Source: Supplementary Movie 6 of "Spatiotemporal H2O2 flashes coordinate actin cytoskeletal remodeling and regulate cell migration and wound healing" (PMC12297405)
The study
The authors work with cultured human epithelial cell lines and ask whether DUOX2, an NADPH oxidase enzyme that makes hydrogen peroxide (H2O2), plays a part in actin remodelling, cell movement and wound closure.

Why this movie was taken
It is part of the work on single-cell migration. The cells are BxPC3 (human pancreatic line) with their own DUOX1 and DUOX2 intact, stably expressing HyPer7-MEM, a membrane-targeted fluorescent H2O2 sensor. No extracellular stimulus was added. Live confocal imaging, one image every 10 s; scale bar 10 µm according to the legend. Only the 488 nm channel is shown, as a heatmap of pixel intensity: blue is low, red is high. It is not a 488/405 ratio, so the amount of sensor-bearing membrane may also affect brightness. One panel. The first and last frames appear to show different cells, so the file probably joins more than one clip; where they change is not stated. No clock is visible in the frames checked.

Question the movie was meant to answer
Where and when does the H2O2 sensor signal change in a migrating cell, and how does that relate to movements of the cell edge?

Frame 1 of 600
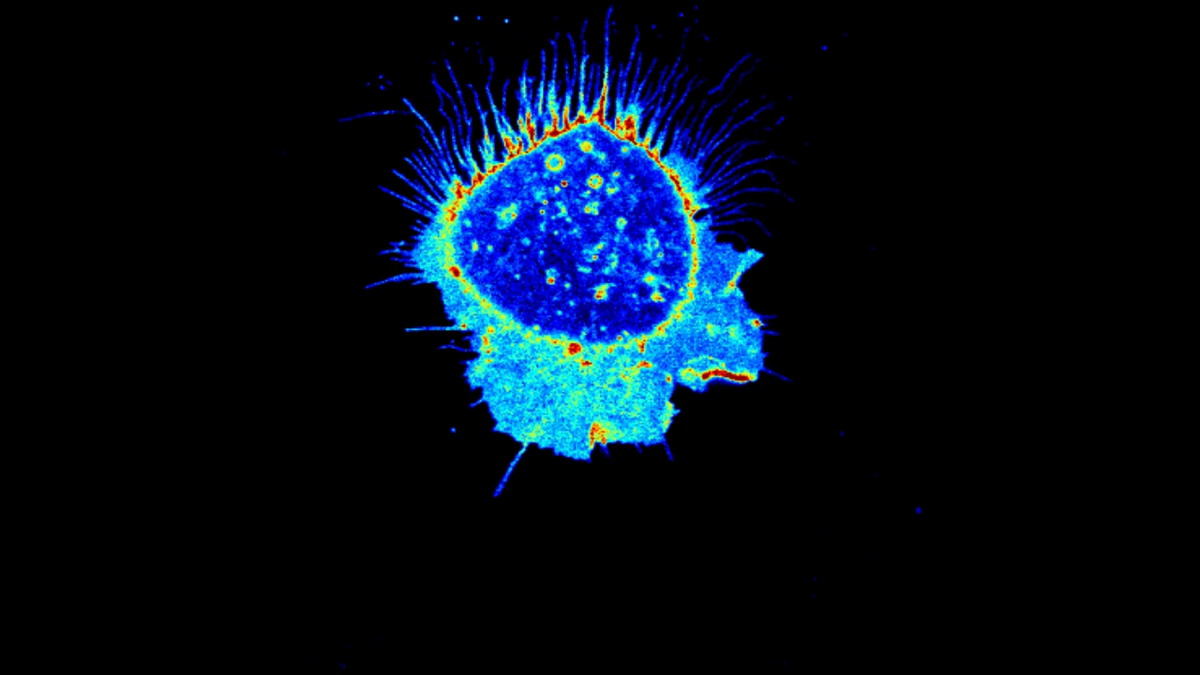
A single BxPC3 pancreatic epithelial cell sits here without neighbours, apparently polarised for crawling. In such cells, actin polymerisation pushes a thin lamella forward, adhesions grip the substrate, and myosin contraction draws up the body and rear. DUOX2, a calcium-activated enzyme, passes electrons from NADPH to oxygen and releases H2O2 outside the membrane; some re-enters and can oxidise cysteines in phosphatases and actin regulators. HyPer7-MEM, on the membrane, fluoresces more under 488 nm excitation when H2O2 oxidises it, so the movie asks whether oxidation rises where and when the edge moves.

The cell has spread a broad lamella on one side of its rounded body, while the opposite margin carries dozens of long, thin processes, probably retraction fibres left as that side withdrew, though some may be filopodia. This suggests travel toward the lamella, which one frame cannot prove. Sensor signal is strongest in a ruffle-like band on the side lobe, a small patch at the lamella's front and the bases of the fibres. Local H2O2 could explain this, but so could folded or stacked membrane in this unratioed channel. Inside the dim body, rings and spots show sensor on vesicles, probably endosomes or macropinosomes.

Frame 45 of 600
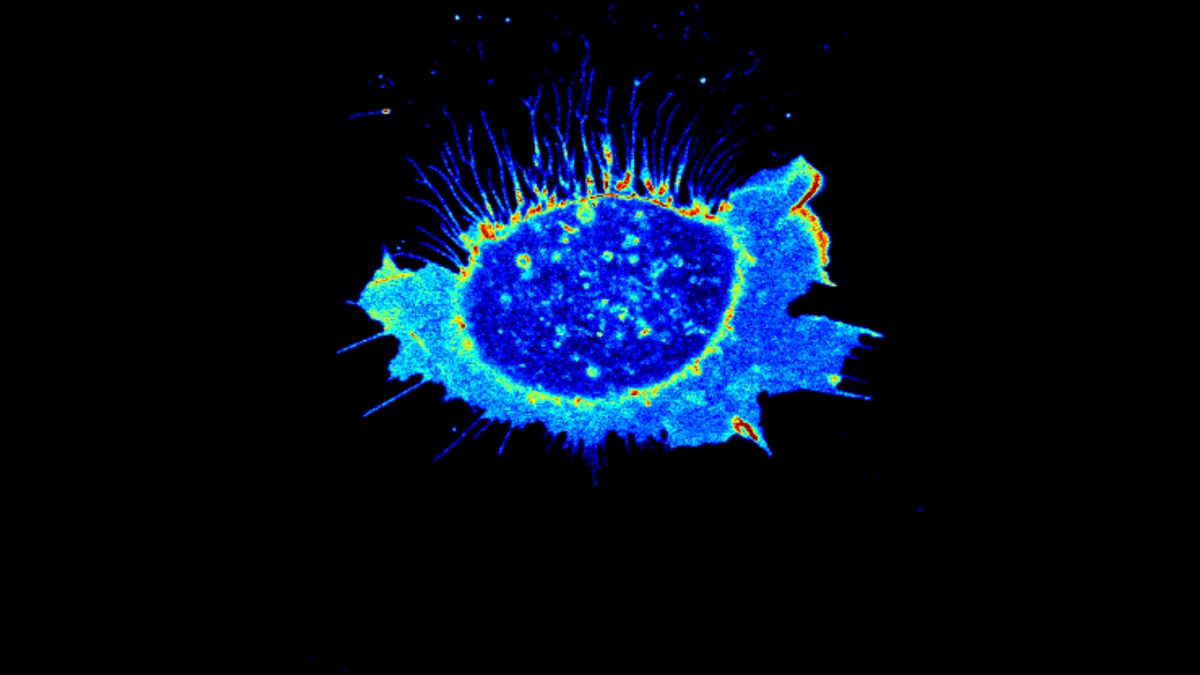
The cell is crawling away from its fringe of thin processes: the rear margin has withdrawn and the body has followed by about the same distance, probably pulled by myosin contraction. The fibres stay behind as the margin recedes, and scattered fragments remain where some ended, which supports retraction fibres over filopodia. Over fifteen new images (about 2.5 minutes at 10 s each, longer if images were left out) the leading side also reorganises. The single forward lamella shortens while lobes spread from both flanks, most on the side that carried the ruffle, and the body widens across the direction of travel. Actin assembly, probably driven by Rac and Arp2/3, seems to be shifting between competing sites.

Intense sensor bands repeatedly appear and vanish along protruding margins, first on the front and side lobes, later on the widening flank. Yet one broad flank extension advances with little signal, so protrusion alone does not require brightening. The bands resemble ruffles, where brief H2O2 production or folded membrane could each raise the signal. The rear fibre bases stay bright during withdrawal, where membrane probably gathers.

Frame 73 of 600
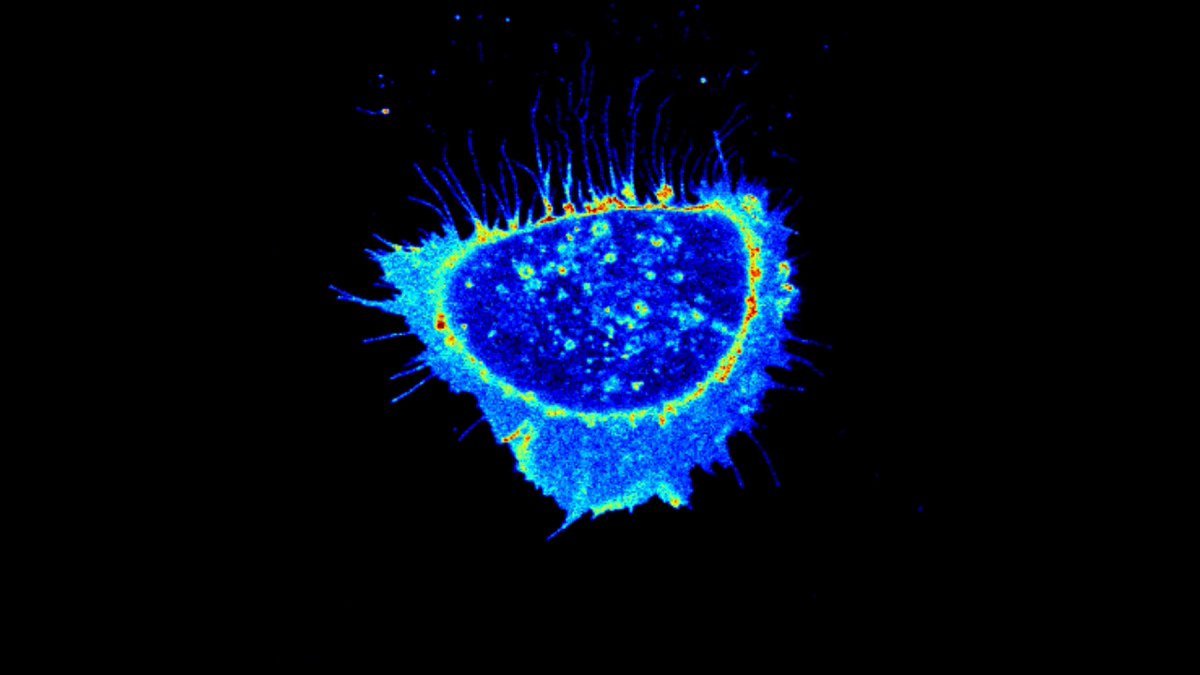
The cell is settling the competition between its protrusions. Over nine new images (about 1.5 minutes at 10 s each, longer if images were left out) it withdraws the broad flank lobes and builds a new lamella directly opposite the retraction fibres, so its front-rear axis returns. The larger flank shrinks to a narrow skirt, leaving thin fibres of its own, while a small lobe appears at the front and widens into a broad sheet. Limited actin, membrane or Rac activity may let one front win, while contraction pulls in the others. The body follows only slightly, and the rear edge flattens.

Sensor brightness does not track protrusion simply. A bright fold at the front corner fades as a lobe spreads beside it, and the sheet then advances with modest signal, mostly at its rim. The flank lobe nearest the retraction fibres keeps an intense rim both while extending and while pulling back. An early H2O2 burst is possible, but a fold flattening out would look the same. A ring on the retracting flank, perhaps a macropinocytic cup, breaks into patches without visible uptake.

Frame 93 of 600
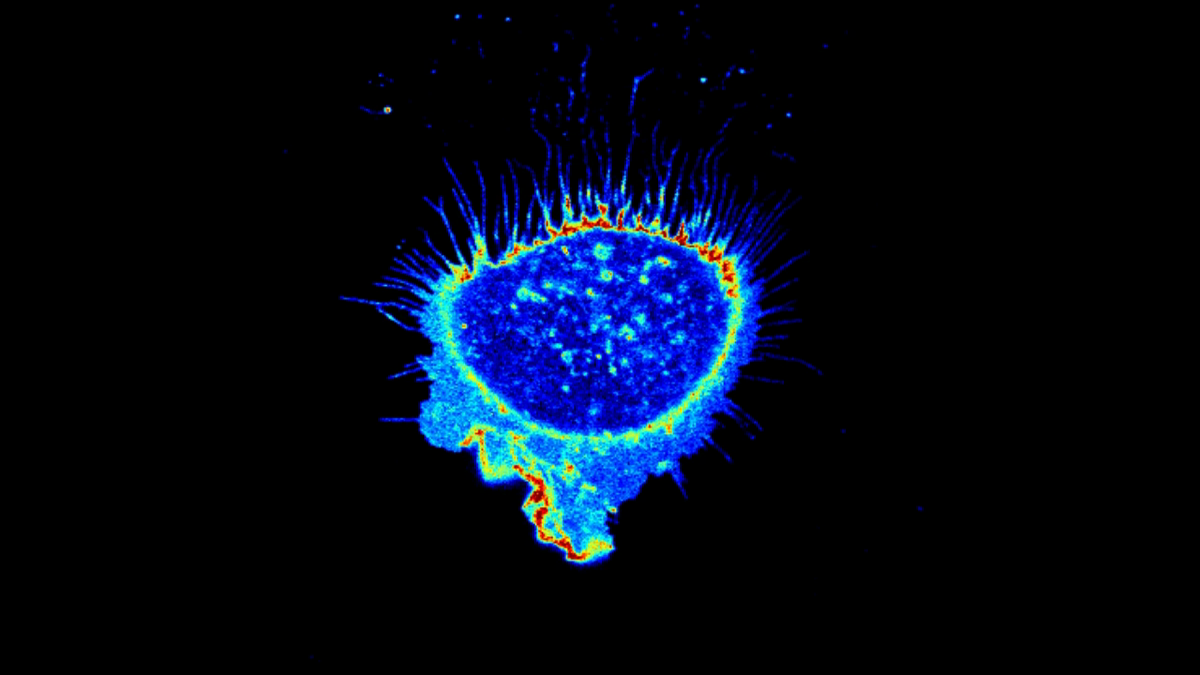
The cell commits further to its front: actin-driven protrusion and ruffling concentrate in a narrow forward lobe while the body follows. Over seven new images (about 1.2 minutes at 10 s each, longer if images were left out) the rear margin and the body's front boundary advance by similar amounts, so the body is translocating, probably by myosin contraction and front traction. The remaining shoulder lobe withdraws, leaving fresh retraction fibres. Sensor signal strengthens at their bases, where membrane probably bunches.

At the front, the edge brightens first, then a lobe pushes past it with a dimmer tip. The bright band is left at the lobe's base, then shifts rearward and breaks up, as ruffles do in other cells. By the end, intense folds line one side and the tip, while the lamella's other side has retracted and a modestly bright flank lobe has spread. Brightening before extension could mean H2O2 production primes actin assembly, but the soft halo outside these edges suggests lifted, folded membrane, which could also raise the signal.

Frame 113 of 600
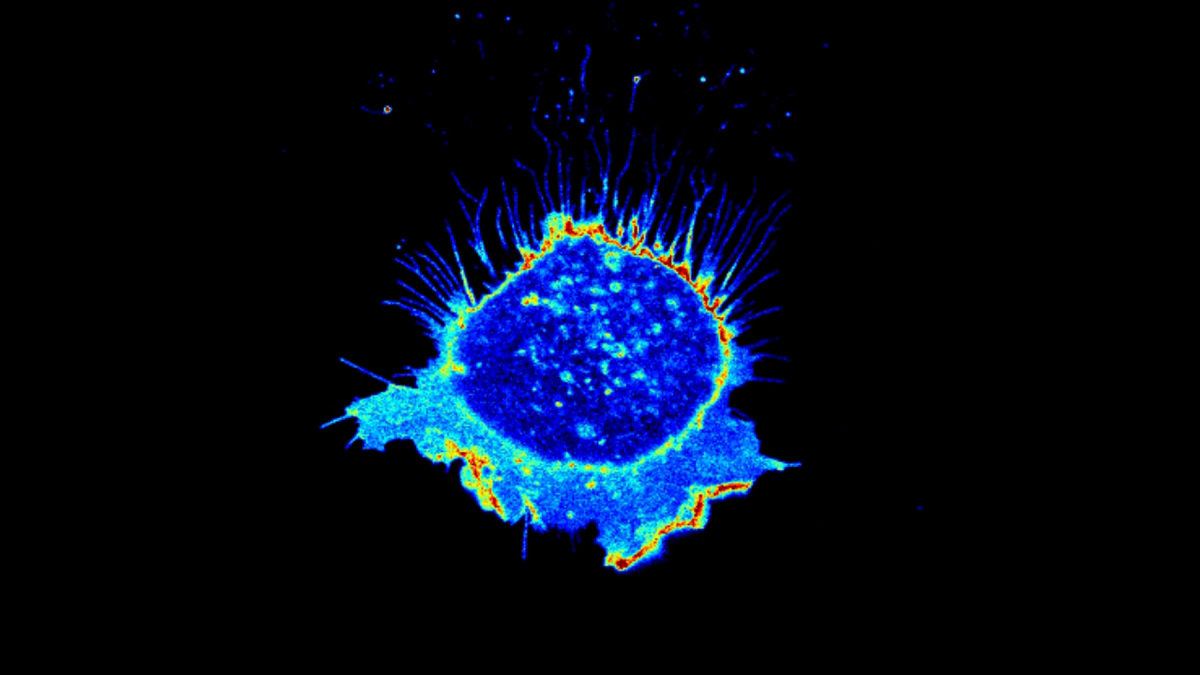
The cell switches its front: the lamella flank that had pulled back spreads again, while the heavily ruffled lobe beside it collapses. Over seven new images (about 1.2 minutes at 10 s each, longer if images were left out), the new sheet first advances thin and weakly bright. Its edge then brightens as a broad band and, as the outward advance slows, sharpens into an intense rim. That order reverses the earlier brightening-then-extension and weakens H2O2 priming as a general rule. H2O2 could instead rise as protrusion stalls, or the edge could be lifting into a ruffle that stacks membrane. The old lobe's folds move rearward and fragment as it withdraws, leaving a thin fibre. The opposite flank lobe also extends with little signal, then narrows, trailing fibres.

The body's front boundary moves forward and the rear shoulders draw in, but the rear midpoint barely moves, so the back becomes peaked. Adhesions probably still anchor that midpoint against contraction, and sensor signal remains strong at the fibre bases.

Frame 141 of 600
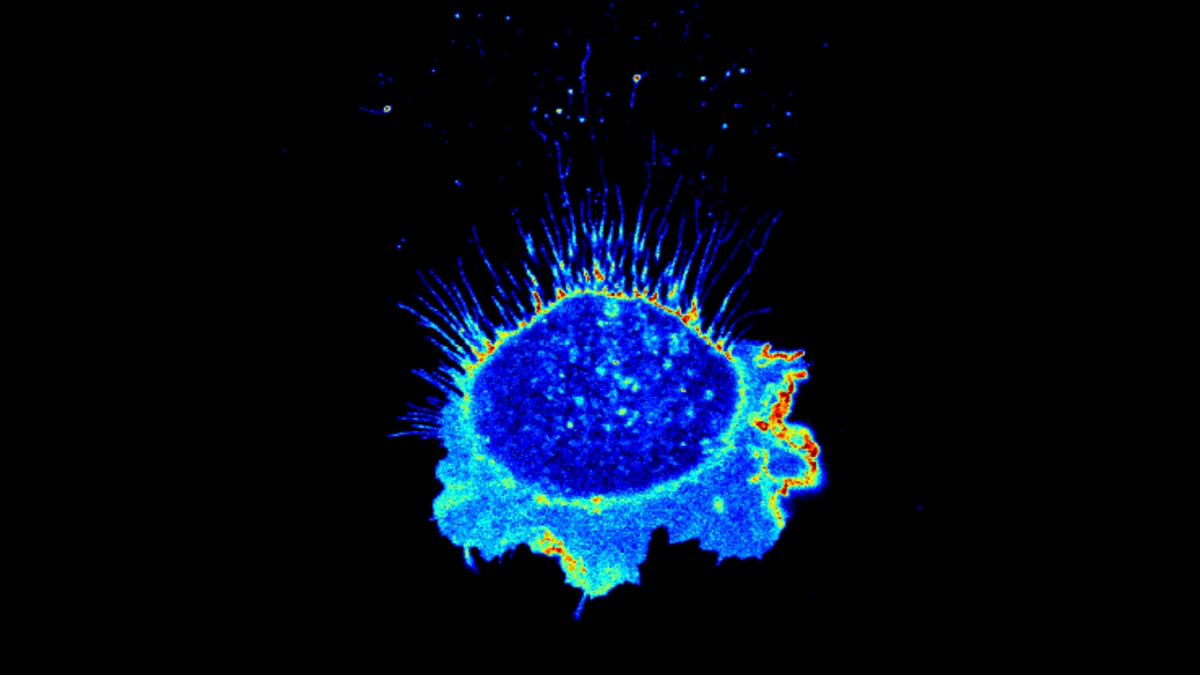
The cell frees its anchored back. Over nine new images (about 1.5 minutes at 10 s each, longer if images were left out) the peaked rear midpoint at first hardly moves, then pulls in steadily, advancing roughly twice as far as the body's front boundary, so the body shortens along its axis and the peak flattens. Rear adhesions probably gave way to myosin contraction. The thick sensor band there thins into spots at fibre bases while the nearby fibre segments brighten, as if bunched membrane were being drawn out into fibres, which favours membrane amount over local H2O2 at this site.

At the front, ruffling travels sideways. The intense rim breaks up, leaves the front tip, and shifts along the margin to one flank, reaching the fibre zone as curling lobes. One loop around a dim centre could be a macropinocytic cup, but no closure is seen. The vacated front stays spread with little signal. On the opposite side, the edge brightens, then a dimmer sheet extends past it, leaving the fold behind. Both orders therefore occur in one cell, so brightening marks ruffling more reliably than advance.

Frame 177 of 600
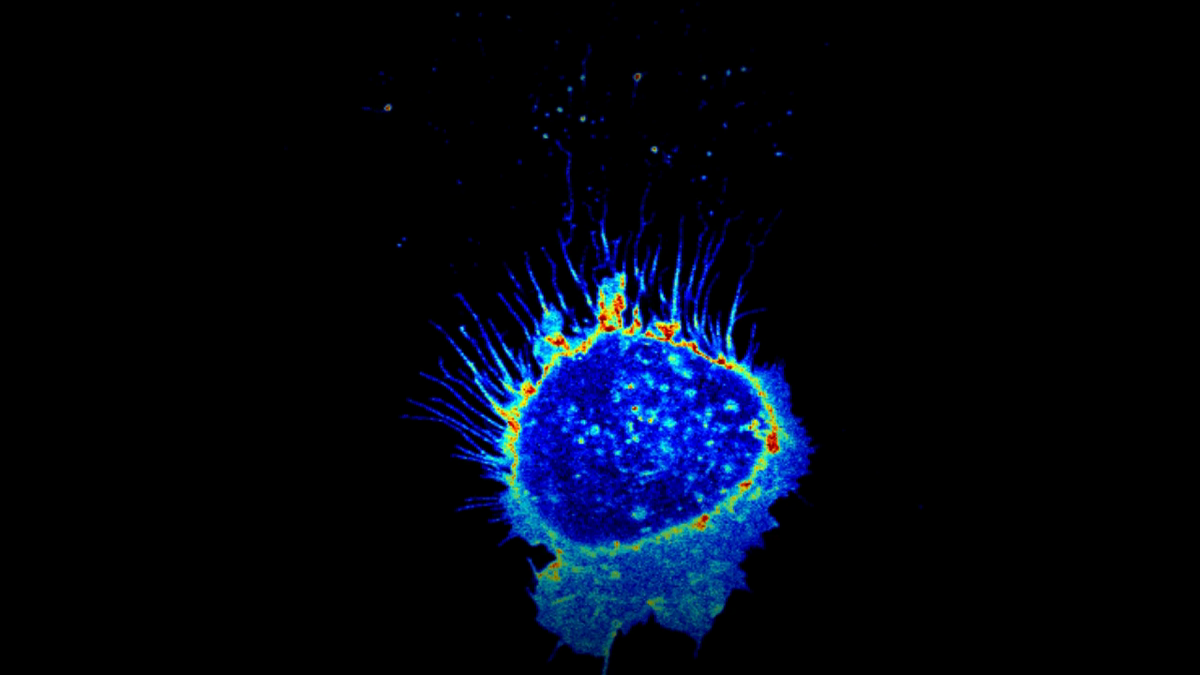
The cell concentrates its protrusion in one front and carries its body forward, with the body's front boundary and the rear midpoint advancing by similar amounts over twelve new images (about two minutes at 10 s each, longer if images were left out). The notched front fills in, then extends as a single tongue-like lamella. The flank shoulder away from the ruffles withdraws, trailing fibres, probably under myosin contraction. On the other flank, the ruffles travel inward and shrink to a compact bright cluster at the body margin, leaving a thin, dim skirt. This suggests ruffle membrane is swept rearward by actin flow, though local oxidation remains possible.

The rear also begins to protrude. Its midpoint gathers bright patches, which rise into a peak and then a blunt lobe among the fibres; a rounded lobe appears beside it. These could be contraction-driven blebs or small actin protrusions growing back along fibres. Brightening precedes extension here, fitting H2O2 priming, but also release of stored membrane. Dimming toward the picture's edges in the last frame looks like a video fade, not sensor reduction.

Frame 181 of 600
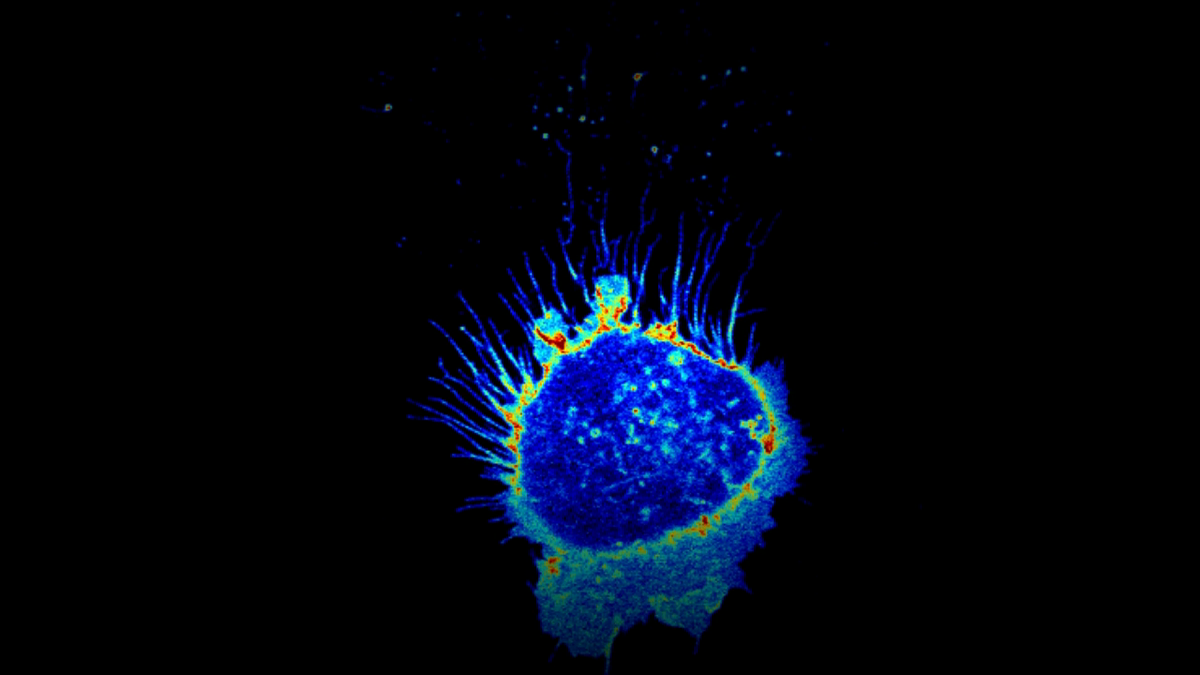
The cell's rear keeps protruding while its body and front stay nearly in place. The midpoint lobe broadens into a flat-ended sheet with moderate sensor signal, leaving the brightest patches at its base. Its squared tip favours a small actin sheet spreading between retraction fibres over a rounded bleb, though the shape alone cannot settle it. The patches could be membrane unfolding into the sheet or a local drop in H2O2. The neighbouring rear lobe does the opposite: its bright patch becomes an intense curved band while its outline barely changes, as a fold or local oxidation could produce.

At the front flank, the small gap between a side spike and the lamella is largely filled, and the bright patch there compacts toward the body, probably with rearward actin flow. Vesicles inside the body rearrange more than the cell edge does.

The picture changes only once here, so all of this is one step between two recorded images, 10 s if none was left out.

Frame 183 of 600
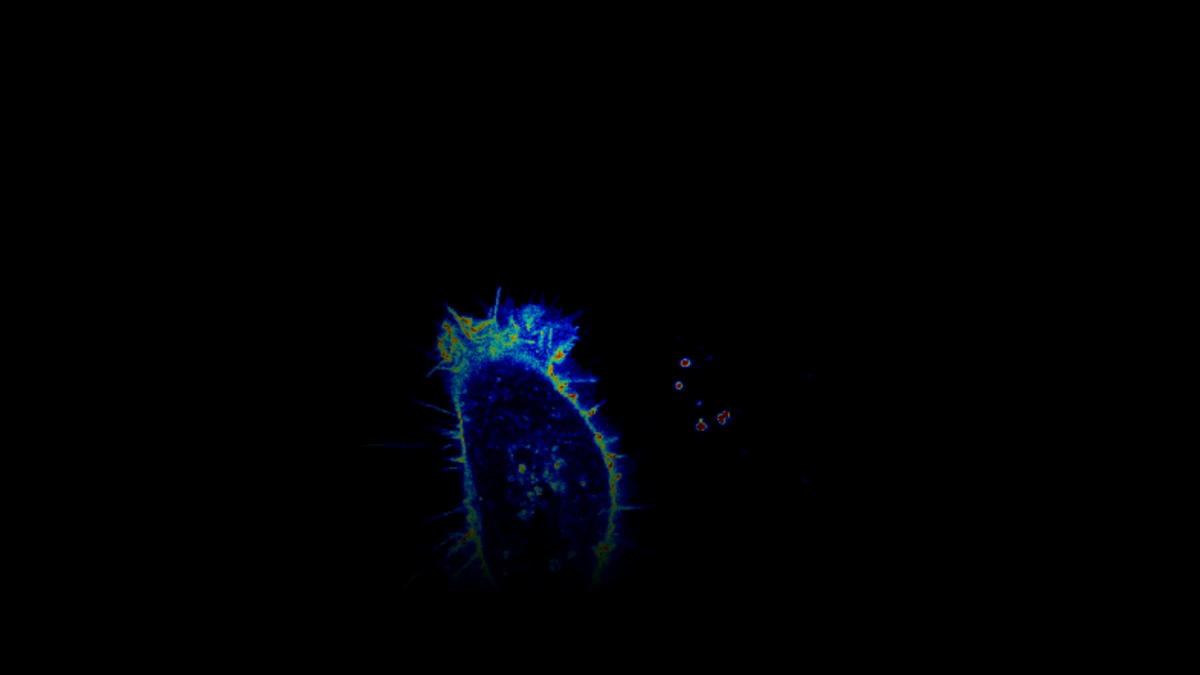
The movie now turns to a different cell; the first does not visibly change before the cut, so nothing here continues its migration. This second BxPC3 cell looks elongated, with a compact, ruffled lobe at one end of a long, smooth-sided body. That lobe is probably its actin-driven front, but one frame cannot show direction, and the opposite end is lost in the dark. That darkening is probably a video fade, so it should not be read as low H2O2 at the rear.

The lobe's sensor signal follows short straight ridges and a folded corner, while its thinner sheet and the fine spikes beyond are mostly dimmer. The flanks carry short spikes, probably filopodia or retraction fibres, many with bright spots at their bases. As in the first cell, either local H2O2 or stacked membrane could produce this pattern. Vesicles, probably endosomes, cluster within the body. The intense round bodies outside could be shed membrane or debris; their origin is not seen.

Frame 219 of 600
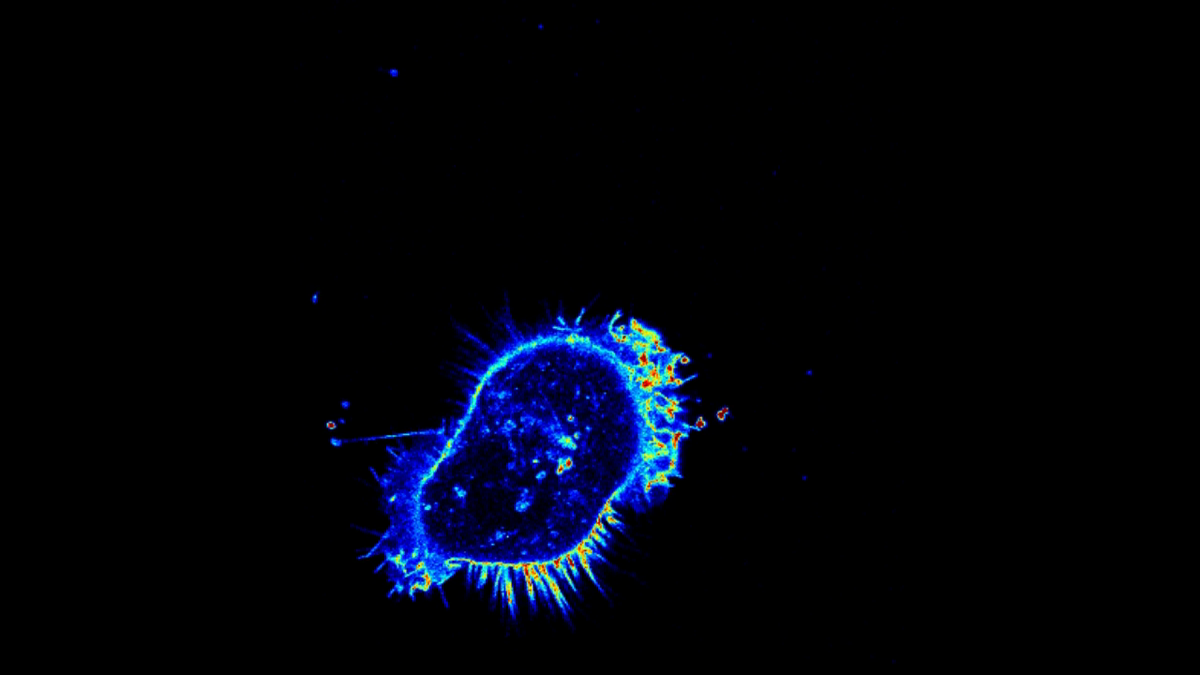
The second cell gives up the ruffled lobe at its tip and repolarises sideways, with two new protrusions on opposite sides turning its long axis from end-to-end to diagonal. The old lobe's folds shrink to scattered ridges as a sheet grows from the adjacent flank. The cell's far end, now visible as a smooth round margin, pulls in and trails lengthening fibres, bright near their bases, so these are probably retraction fibres drawn out by myosin contraction. A second, mostly dim sheet spreads where that end meets the opposite flank, so the pull could also be stretching the body between competing fronts.

On the ruffling flank, the sheet appears first, thin and dim apart from one bright patch. Its rim then brightens, and folds fill it while the edge still creeps outward. Sensor signal therefore follows initial protrusion here, without marking a stall. Ruffle-linked H2O2 or stacked membrane would both fit. The early overall brightening is a video fade-in.

